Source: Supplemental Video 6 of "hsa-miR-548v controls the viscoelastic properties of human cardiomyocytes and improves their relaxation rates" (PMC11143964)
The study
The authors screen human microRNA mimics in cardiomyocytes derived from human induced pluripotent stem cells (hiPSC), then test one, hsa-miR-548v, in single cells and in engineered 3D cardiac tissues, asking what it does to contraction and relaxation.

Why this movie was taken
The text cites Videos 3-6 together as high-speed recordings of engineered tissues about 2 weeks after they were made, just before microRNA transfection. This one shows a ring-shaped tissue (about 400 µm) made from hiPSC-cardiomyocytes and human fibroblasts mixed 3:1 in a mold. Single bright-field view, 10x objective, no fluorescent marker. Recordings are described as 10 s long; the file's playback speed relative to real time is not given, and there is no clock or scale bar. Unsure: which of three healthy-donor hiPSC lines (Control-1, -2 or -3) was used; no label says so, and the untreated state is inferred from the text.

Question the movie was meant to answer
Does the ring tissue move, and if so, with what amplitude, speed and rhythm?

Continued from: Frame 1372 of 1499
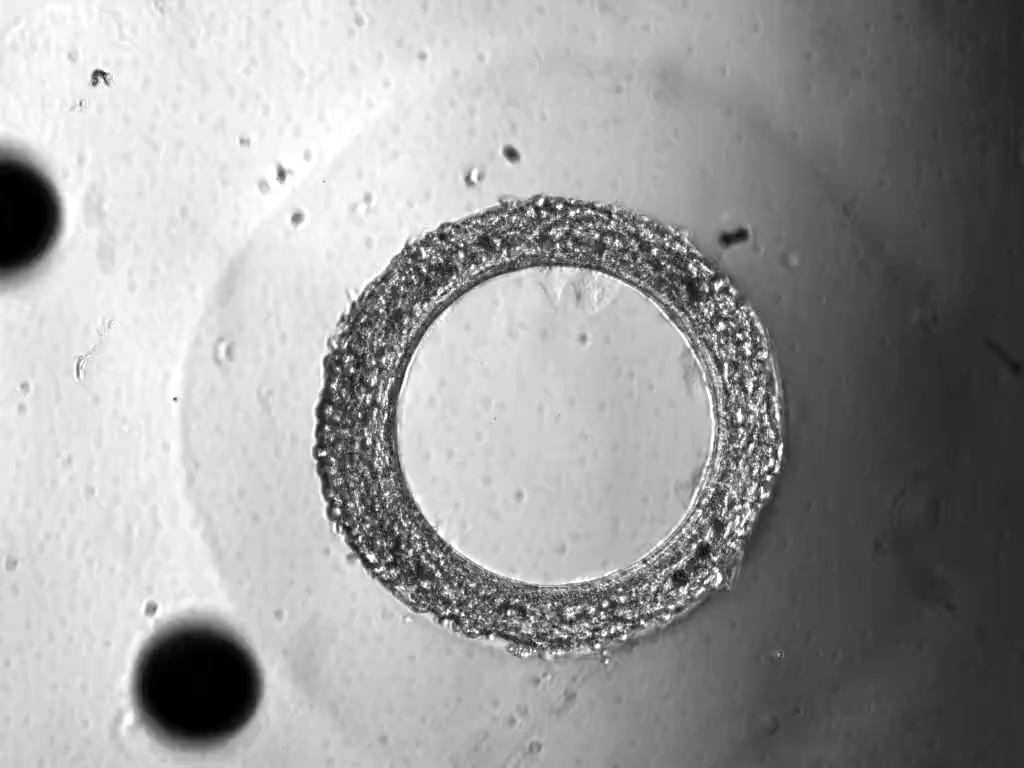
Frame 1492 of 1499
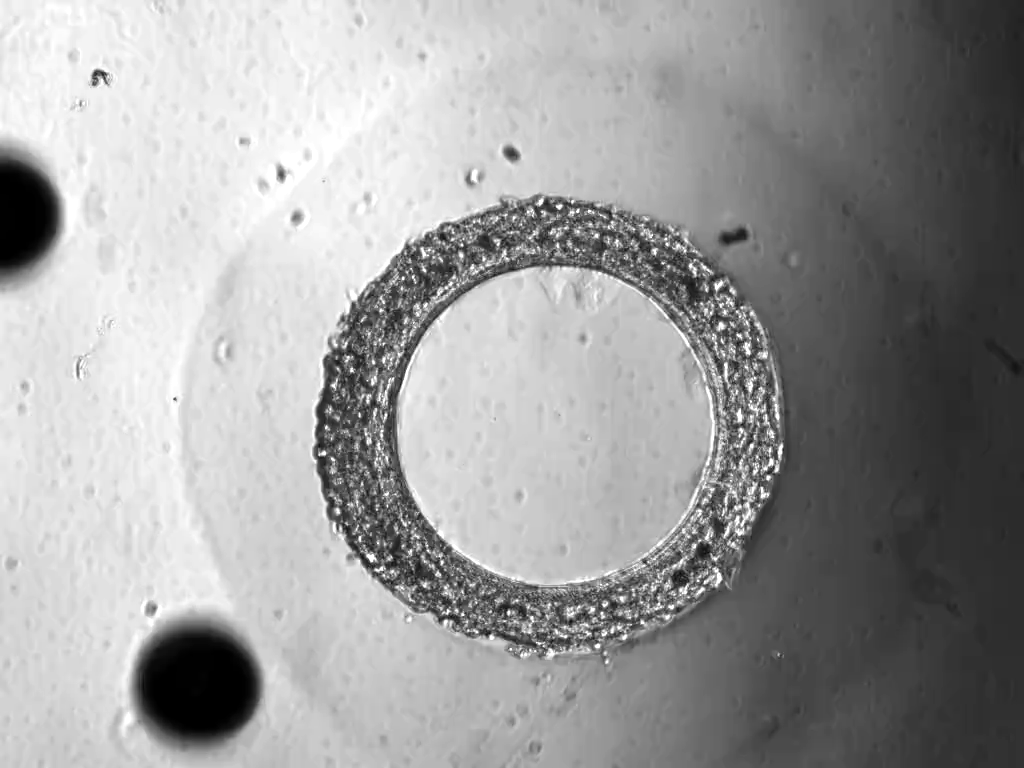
The cardiomyocytes deliver one more coordinated twitch and return to diastole. The ring is at rest at frame 1392, about a tenth narrower across its slightly faceted lumen at 1412, almost fully re-lengthened at 1432, and still from 1452 to 1492.

This beat starts about 101 frames after the one near 1299, with only rest seen between them. The slower pace of the preceding two intervals therefore persists: about 101 frames each, against 97 at the start. Over all 14 intervals the mean is about 99 frames, with none missed or premature, so the rhythm is very regular despite the small slowing. The next beat would be due just as the recording ends.

The tissue therefore beats at roughly 90 per minute, if 1,499 frames span 10 s, with each twitch lasting just under 0.3 s. Constant shortening and resting length suggest one dominant pacemaker site and balanced calcium cycling, though neither voltage, calcium nor force is measured here.

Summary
HiPSC-cardiomyocytes, mixed with fibroblasts in a closed ring, shorten together and squeeze the lumen, then relax to a constant diastolic size. Excitation presumably starts at one dominant pacemaker site and spreads through gap junctions. Calcium release would then drive shortening; calcium removal, titin, matrix and probably a soft central pillar, like that of a similar ring assay (PMC11001295), would restore length.

The first twitch began near frame 8, peaked near 22 and was almost over by 46. Fifteen twitches follow one another, the last peaking near 1411, on average 99 frames apart, with no dropped or extra beat. Peak shortening (10.3-10.4% of diameter) and resting lumen stay constant, arguing against fatigue or contracture. The interval lengthens from about 97 to 101 frames, so the pacemaker slows slightly. Relaxation is nearly twice as slow as shortening and ends in a small tail, during which the pale rim outside the lower wall keeps narrowing. Times in seconds assume 1,499 frames span 10 s.

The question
Yes, the ring moves. Movement and regularity are answered clearly; absolute speed and distance only partly. At each peak the lumen is about a tenth narrower in diameter (a fifth in area), as near frames 22, 317, 514, 1312 and 1411, against rest at 1, 70, 391, 1051 and 1492. If the ring is 400 µm across its outer edge, that is roughly 30 µm. Shortening takes about 0.1 s from start to peak and relaxation about 0.15 s; a twitch lasts just under 0.3 s. Diameter falls at about one resting diameter per second on average and about twice that at its fastest. The 15 beats run at about 93 per minute at first and 89 at the end. Another ring from the same study (Video 5) shortens more, about 14%, and beats only every 245 frames or so, so amplitude and rate differ between tissues. Without confirmed playback speed or scale, micrometres and seconds remain estimates; force is not measured, and microRNA effects are not tested.

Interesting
1. Inner margin and outer rim settle differently. The inner margin is within about 2% of the twitch from rest some 40 frames after the upstroke, while the rim below the outer wall keeps closing until late diastole. The lumen may recoil onto an elastic pillar while an outer layer creeps back viscously; in the similar assay fibroblasts form a basal layer on the glass (PMC11001295), and this rim may be part of it. The difference recurs in the average of many beats; its cause is a guess. Vimentin staining, bead tracking and mild collagenase would test it.

2. The lumen becomes faintly faceted at peak, in a similar pattern from beat to beat. Repetition suggests fixed patches of stiff matrix or fewer myocytes. I am moderately confident of the pattern, less of the cause, since the deviation from a circle is under 1% of the radius. Regional strain maps followed by troponin, vimentin and collagen staining of the same ring would test it.

3. Beat intervals average about 97 frames at the start, 99 in the middle and 101 at the end. The 4% slowing exceeds reading error, since upstroke and relaxation times agree on it, but ten seconds cannot separate a trend from ordinary wandering. Cooling, or changing funny current or calcium cycling, could cause it. Longer, temperature-controlled recordings with voltage or calcium dyes, with and without ivabradine, would tell.

